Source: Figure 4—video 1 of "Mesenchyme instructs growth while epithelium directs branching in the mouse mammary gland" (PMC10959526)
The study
The authors separate epithelium and mesenchyme from mouse embryonic mammary and salivary (submandibular) glands, recombine them in different pairings, culture them on filters, and test what each tissue contributes to growth and branching.

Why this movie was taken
It follows three recombined explants side by side. Left: E13.5 salivary epithelium with E13.5 salivary mesenchyme. Middle: E16.5 mammary epithelium with E13.5 salivary mesenchyme. Right: E16.5 mammary epithelium with E16.5 mammary mesenchyme. Epithelium and mesenchyme come from embryos ubiquitously expressing different fluorescent proteins (GFP or tdTomato); the bright grey signal is the labelled epithelium (which protein is not stated for this movie). Widefield time-lapse, 10x objective, one image every 2 h, starting 48 h after recombination; the printed clock runs from 48 to 96 hours. Scale bar 500 µm.

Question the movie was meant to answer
How does each epithelium grow in the mesenchyme it is paired with, and how do its new branches form (by splitting of a tip or from the side of an existing branch)?

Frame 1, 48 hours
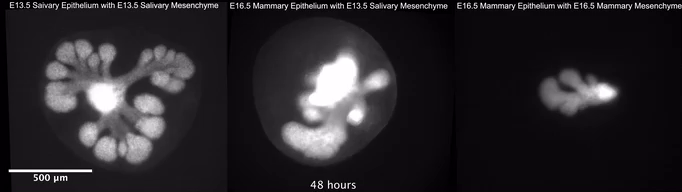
Each explant joins an epithelium, which builds the ducts and tips, to a mesenchyme that supplies growth factors and matrix. In both glands, exchange between these layers is known to drive epithelial proliferation and shape change. Salivary epithelium typically multiplies its end buds by clefting, whereas mammary epithelium can both split its tips and sprout from the side of a duct. Swapping the mesenchyme asks which behaviours the epithelium carries with it and which the mesenchyme imposes.

After 48 h together, all three epithelia have already formed lobes or branches, but to very different extents. The salivary epithelium in its own mesenchyme has built a tree, with narrow stalks radiating from a thick centre and ending in about twenty rounded buds, some still closely paired as if recently cleft. The mammary epithelium in salivary mesenchyme is bulky, with a broad, bent terminal lobe and several shorter buds inside the faint disc that is probably mesenchyme. Its saturated core is probably thick, stacked tissue, so brightness there cannot be read as activity. The mammary epithelium in mammary mesenchyme is much smaller, with only a few short lobes. Salivary mesenchyme may therefore already be promoting mammary growth, although starting sizes are not shown, and one frame cannot reveal how any branch arose.

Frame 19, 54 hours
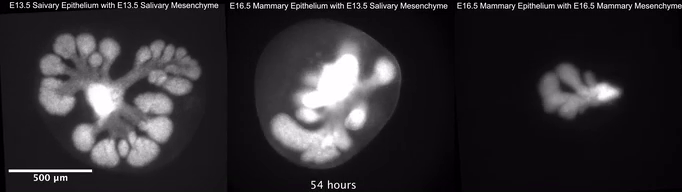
The mammary epithelium in salivary mesenchyme is now reshaping fastest, by extending and subdividing tips it already has. Its broad terminal lobe lengthens at one end, while notches deepen along the rest until several smaller lobes stand apart. This looks like tip splitting rather than sprouting from a duct, although the overlapping tissue could hide side buds. A separate bud advances outward on a lengthening stalk, and the faint mesenchymal rim bulges beside it, perhaps pushed by the bud or spreading with it.

The salivary epithelium expands more evenly: its buds swell and move outward, and several acquire notches, as expected of early clefting. In cultured salivary glands, clefts form as proliferation concentrated in the outer bud layers makes the surface buckle and fold inward [PMC5954160].

The mammary epithelium in its own mesenchyme grows too, more slowly: its upper lobe lengthens and its terminal lobe begins to bulge at one corner. Its projected area rises by about a fifth over these 6 h, against somewhat over a quarter in salivary mesenchyme. The gap in pace is therefore modest, though it fits a growth-promoting effect of salivary mesenchyme, probably through secreted factors, which are not visible here.

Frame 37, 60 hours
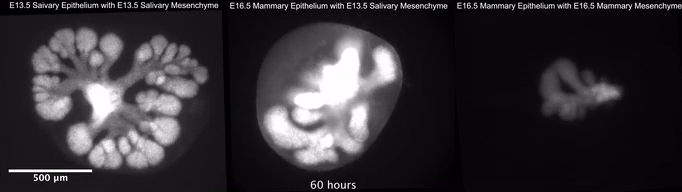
The salivary epithelium now multiplies its buds faster than either mammary explant, while the mammary epithelium in salivary mesenchyme mainly elongates its tips. In the salivary pairing, several broad buds that were only notched at 54 h divide into clusters of two or three, with clefts deepening progressively. Existing tips are therefore being partitioned, probably as surface cells keep expanding and folding in against basement membrane.

In salivary mesenchyme, mammary tips extend by different routes. One rounded bud stretches into an oblong, the large curved lobe bends further around its neighbour, and the gap beside the lowest lobe deepens. The bud near the mesenchymal rim broadens along it, which could precede a split, but no division is visible yet. Growth support thus need not impose salivary-style rapid clefting.

The mammary epithelium in its own mesenchyme is branching as well as enlarging. The bulging corner of its terminal lobe pinches into a separate bud, as expected of tip subdivision, while small bumps begin to stand out from the lower side of the axis and from the flank of the bright core. Its dimming is one abrupt step, so it probably reflects imaging rather than cell loss.

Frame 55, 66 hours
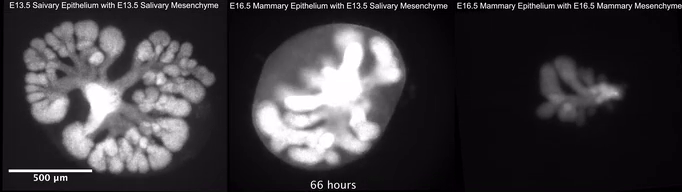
The mammary epithelium in salivary mesenchyme now combines steady tip elongation with new subdivision. The rim-facing bud that had broadened becomes T-shaped: its two ends extend in opposite directions along the rim from one stalk, the clearest tip split so far. The oblong bud becomes a long finger reaching away from the core. The large curved lobe gains an indentation on its outer flank by 64 to 66 h, with a bulge well behind the advancing tip, about 0.25 mm away; that position favours a side bud, although an uneven tip split remains possible. The lower bud facing the opposite rim pushes out an angled lobe, and a blurred bulge grows from the core's flank, perhaps a deeper branch coming into view.

The salivary epithelium continues partitioning its buds: clefts sharpen while daughter buds move outward, consistent with proliferation coupled to surface folding.

The mammary epithelium in its own mesenchyme now branches in a second way. Its separated lower bud lengthens into a short finger, while several small buds emerge from the sides and end of the axis around the bright core, away from existing tips. This looks like lateral sprouting, which is known in mammary but not salivary branching [PMC10300433]. Elongated mammary branches persist in both mesenchymes, suggesting that the epithelium retains some control over form.

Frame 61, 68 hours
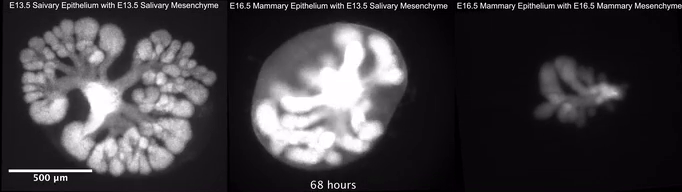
The mammary epithelium in salivary mesenchyme continues the outgrowth it had already begun, with no clear new branch over these 2 h. The long finger and its neighbour below both advance toward the large curved lobe. On that lobe's outer flank the indentation deepens slightly, and the tissue behind it pushes further toward the rim. That persistence supports a real branching event, probably a side bud given its distance from the tip. The blurred bulge on the core's flank also spreads a little further into mesenchyme, so it is probably a growing branch, but its origin is still hidden.

The salivary epithelium sharpens a few constrictions between adjoining lobes, consistent with progressive clefting of existing buds.

The mammary epithelium in its own mesenchyme also keeps growing: the finger from its terminal lobe and the small buds around its core all lengthen a little. The buds' steady extension makes it unlikely that they are only deeper tissue coming into focus. This explant remains far smaller than its counterpart, but it is not arrested.

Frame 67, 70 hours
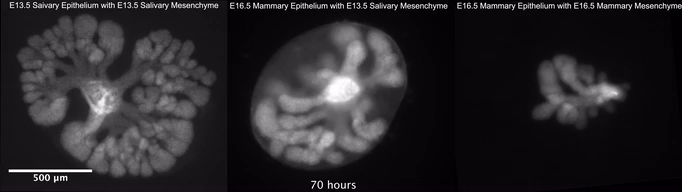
The mammary epithelium in salivary mesenchyme makes little new outgrowth over these 2 h, but its architecture can now be read. The abrupt dimming of this explant and the salivary one is almost certainly an exposure change, not lost reporter or dying cells, and it removes most of the saturation. Several mammary branches taper toward a compact oval core and widen toward rounded ends, as expected if growth is concentrated distally. Much of the core's earlier apparent bulk was therefore saturation. The supposed single bulge on its flank resolves into a short, rounded bud beside the core and fainter, out-of-focus extensions, probably deeper branches. The bud's position suits lateral sprouting, but its origin was not seen.

The salivary epithelium retains its many clefted buds on narrow stalks, without a clear new division. The mammary epithelium in its own mesenchyme shows slightly more distinct small lower lobes, consistent with slow outgrowth continuing.

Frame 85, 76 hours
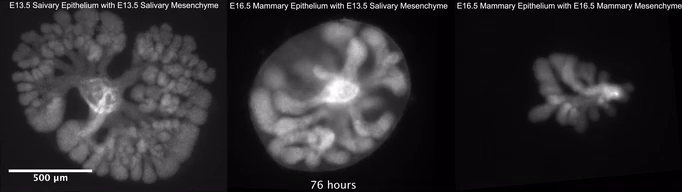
The mammary epithelium in salivary mesenchyme again grows mainly at its branch ends. The long finger stops advancing where it meets the large curved lobe; instead its tip broadens while its stalk stays narrow, as expected if proliferation or cell inflow continues distally. The bulge on the curved lobe's outer flank separates into a rounded bud, and on the T-shaped branch near the rim a small third bud stands out between the two ends. Both arise along existing branches, so they are good candidates for lateral sprouting. The oblong lobe near the lower rim is notched into rounder parts, consistent with tip subdivision. The short bud on the core's flank lengthens into a small finger, though sharper focus may contribute and its origin was not seen.

The salivary epithelium keeps partitioning its buds into smaller, more numerous lobules, while its overall outline expands only modestly; clefting now outpaces spread.

The mammary epithelium in its own mesenchyme is branching steadily too. A cleft divides one broad lower lobe in two, the upper lobe widens and begins to notch, and the side buds near the core become short fingers. Its projected area rises by about 16%, against roughly 20% in salivary mesenchyme, so the two now differ more in size than in relative pace.

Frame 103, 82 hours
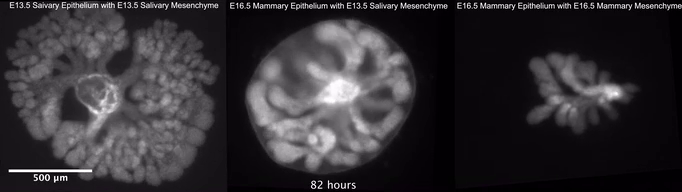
The mammary epithelium in salivary mesenchyme keeps elongating and remodelling its distal ends, filling more of the mesenchyme as the rim moves slightly outward. An oblong lobe near the lower rim is constricted into two rounded buds by 82 h, as expected of tip subdivision. Between 78 and 80 h the club-shaped branch above the core widens into two shoulders, and by 82 h one side runs into the blurred lobe near the rim. This could be a tip split or a bend that overlaps a deeper lobe; fusion cannot be inferred. The rim-facing lobe rounds up and separates further from its small neighbour, while a deeper branch lengthens toward the rim. The bud on the core's flank shows little further growth.

The salivary epithelium subdivides into smaller, more crowded buds. Its centre opens into a wider ring with a dimmer interior, recognizable from about 78 h, possibly an expanding lumen, though widefield imaging cannot establish a cavity.

The mammary epithelium in its own mesenchyme splits an existing tip: its upper lobe, only notched at 76 h, divides into two rounded tips on a shared stalk, and the lobe beside it flattens into two shoulders. Bumps also appear along the outer flank of the long neighbouring branch, behind its tip, so splitting and probable side budding proceed in the same explant.

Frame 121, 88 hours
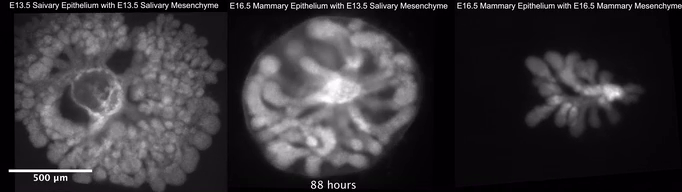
The salivary epithelium is now hollowing at its centre while its buds continue to crowd. The central ring widens from about 0.26 to 0.32 mm and most of its interior becomes dimmer and more uniform, leaving a thin, bright outline with folded strands still along one side. A hollow epithelial sac seen edge-on would look like this, which strengthens the earlier lumen reading; fluid secretion could be inflating it, although neither fluid nor a cavity is shown directly. Beside it, two broad lobes that were separated by a cleft press together by 86 h into a band of small lobules around the remaining gap. This is probably crowding with continued subdivision, not fusion. The outermost buds on that side are cropped at 88 h, not lost.

The mammary epithelium in salivary mesenchyme fills more of its slowly expanding disc. Branches near the rim become more partitioned, a blurred deeper branch extends into open mesenchyme, and a bump begins to protrude from the outer side of a bent branch, well behind its tip, as a side bud would.

The mammary epithelium in its own mesenchyme keeps pace in relative terms, its projected area rising by about a tenth. The bumps on its long branch separate into distinct side lobes, the split upper tips diverge, and the buds at the core's end fan out.

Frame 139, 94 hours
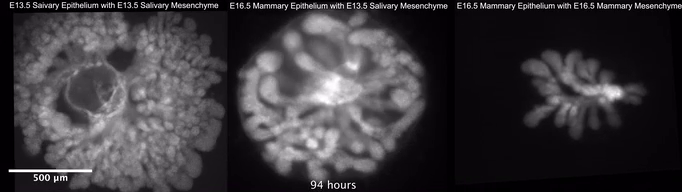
The mammary epithelium in salivary mesenchyme is now growing out to the edge of its mesenchyme and making new buds there. Several peripheral tips reach or bulge the once-smooth rim, giving the explant a scalloped outline by 94 h. The bump on the outer side of the bent branch becomes a rounded bud about 0.3 mm behind the branch tip, the best-resolved lateral sprout in this explant, although overlap with deeper tissue cannot be excluded. A broad lobe at the lower rim divides by clefts into several small buds, so both branching modes appear together. Elsewhere the hooked branch lengthens and the deeper bud advances outward. The rounded lobe near the rim stays nearly spherical until 92 h, then gains a dimmer shoulder, either a beginning split or a deeper lobe emerging.

In the salivary epithelium, the central ring keeps widening and rounding, narrowing the dark gap beside it. This fits an inflating, fluid-filled lumen, still unproven here. Its buds remain crowded, with little clear new clefting.

The mammary epithelium in its own mesenchyme lengthens its fingers more slowly than before, while clefts deepen between the paired upper tips and within the two-shouldered lobe beside them. It still has ample branching activity, so small size has not prevented branching.

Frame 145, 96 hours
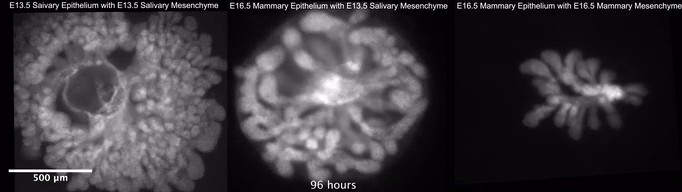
The mammary epithelium in salivary mesenchyme is still extending distal tips as the movie ends. The rounded lobe near the rim becomes oblong as its dim shoulder lengthens toward the neighbouring round bud. No cleft separates the two parts, so this now looks more like tip elongation than a split, although a deeper lobe emerging behind it remains possible. A nearby peripheral tip pushes slightly farther past the rim, and the side bud on the bent branch also lengthens, so the mesenchymal edge has not yet stopped outgrowth.

The salivary epithelium's central ring enlarges slightly, consistent with continued inflation of a possible lumen, while its crowded buds show no clear new division. The mammary epithelium in its own mesenchyme barely changes over these 2 h.

Over the 48 h, mammary epithelium expanded about fourfold in projected area with salivary mesenchyme and a little over two and a half times with its own. Salivary mesenchyme thus accompanied greater growth without turning the elongated branches into salivary-style bud clusters throughout. In both mesenchymes mammary tips split and buds also emerged from the sides of branches, whereas salivary buds mainly clefted. Mesenchyme probably sets much of the growth rate, while the epithelium retains control over branch form.

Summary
In each explant, mesenchyme supplies signals and matrix while epithelium builds ducts and tips. Salivary epithelium in its own mesenchyme had about twenty rounded buds at 48 h. Clefts then partitioned existing buds repeatedly, most clearly from 54 to 66 h, producing many smaller, crowded lobules by 88 h. Its centre opened into a ring from about 78 h, probably a lumen, which reached almost 0.4 mm across by 96 h.

Mammary epithelium in salivary mesenchyme grew strongly, about fourfold in projected area. Broad lobes subdivided from 54 h, a rim-facing bud split into a T by 66 h, and fingers elongated. By 70 h, club-ended branches radiated from a compact core; by 94 to 96 h tips pushed out the mesenchymal rim.

Mammary epithelium in its own mesenchyme stayed smaller but was far from static, growing a little over two and a half times. Buds emerged along its axis from 60 to 66 h, lobes split between 72 and 82 h, and by 88 h short fingers lined both sides. Salivary mesenchyme therefore probably raises growth, while the epithelium retains much control over branch form.

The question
Growth is clear. Mammary epithelium was already about twice as large with salivary as with mammary mesenchyme at 48 h, and about two and a half to three times as large at 96 h. Starting sizes are not shown, and overlap makes projected area an underestimate in the larger explant. Relative growth differed most before about 66 h and became similar later.

Salivary epithelium multiplies mainly by tip clefting (54 to 66 h). Mammary epithelium uses both modes in either mesenchyme. In its own, an upper lobe splits into two tips (74 to 82 h), while buds emerge from the flank of the axis near the core (60 to 70 h) and along a long branch (82 to 88 h). In salivary mesenchyme, tips split (60 to 66 h, 78 to 82 h), and a bud grows from the side of a bent branch about 0.3 mm behind its tip (88 to 96 h). This persistence of lateral budding suggests that branching mode travels with the epithelium. Widefield overlap prevents certainty about each origin, the proportions of the two modes cannot be measured here, and one explant per pairing shows no variation.

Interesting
1. The salivary centre becomes a thin-walled, expanding ring (78 to 96 h), with folded strands persisting on one side. It could be a lumen inflated by secretion, or a cyst caused by blocked drainage. I am moderately confident it is hollow, less so about fluid. Confocal sections with apical markers, puncture, or blocking chloride transport would test this.

2. Salivary buds become smaller as they multiply (48 versus 88 h), so clefting probably outpaces growth of each bud. I am confident about the size change, less about the cause. Three-dimensional bud volumes with EdU labelling, with and without cleft inhibition, would separate the two rates.

3. Mammary tips bulge the mesenchymal rim by 94 h, and one finger broadens rather than advances after meeting a neighbour (76 h). Mesenchymal space or tip-to-tip inhibition may limit elongation. Yet the mesenchymal disc itself enlarges by about half (roughly 0.6 to 0.9 mm² from 48 to 96 h) and shows no late slowdown, so space is not fixed and the epithelium may promote mesenchymal spread. I hold this tentatively, since widefield overlap could mislead. Varying mesenchyme amount and tracking tips by light-sheet microscopy would test it.

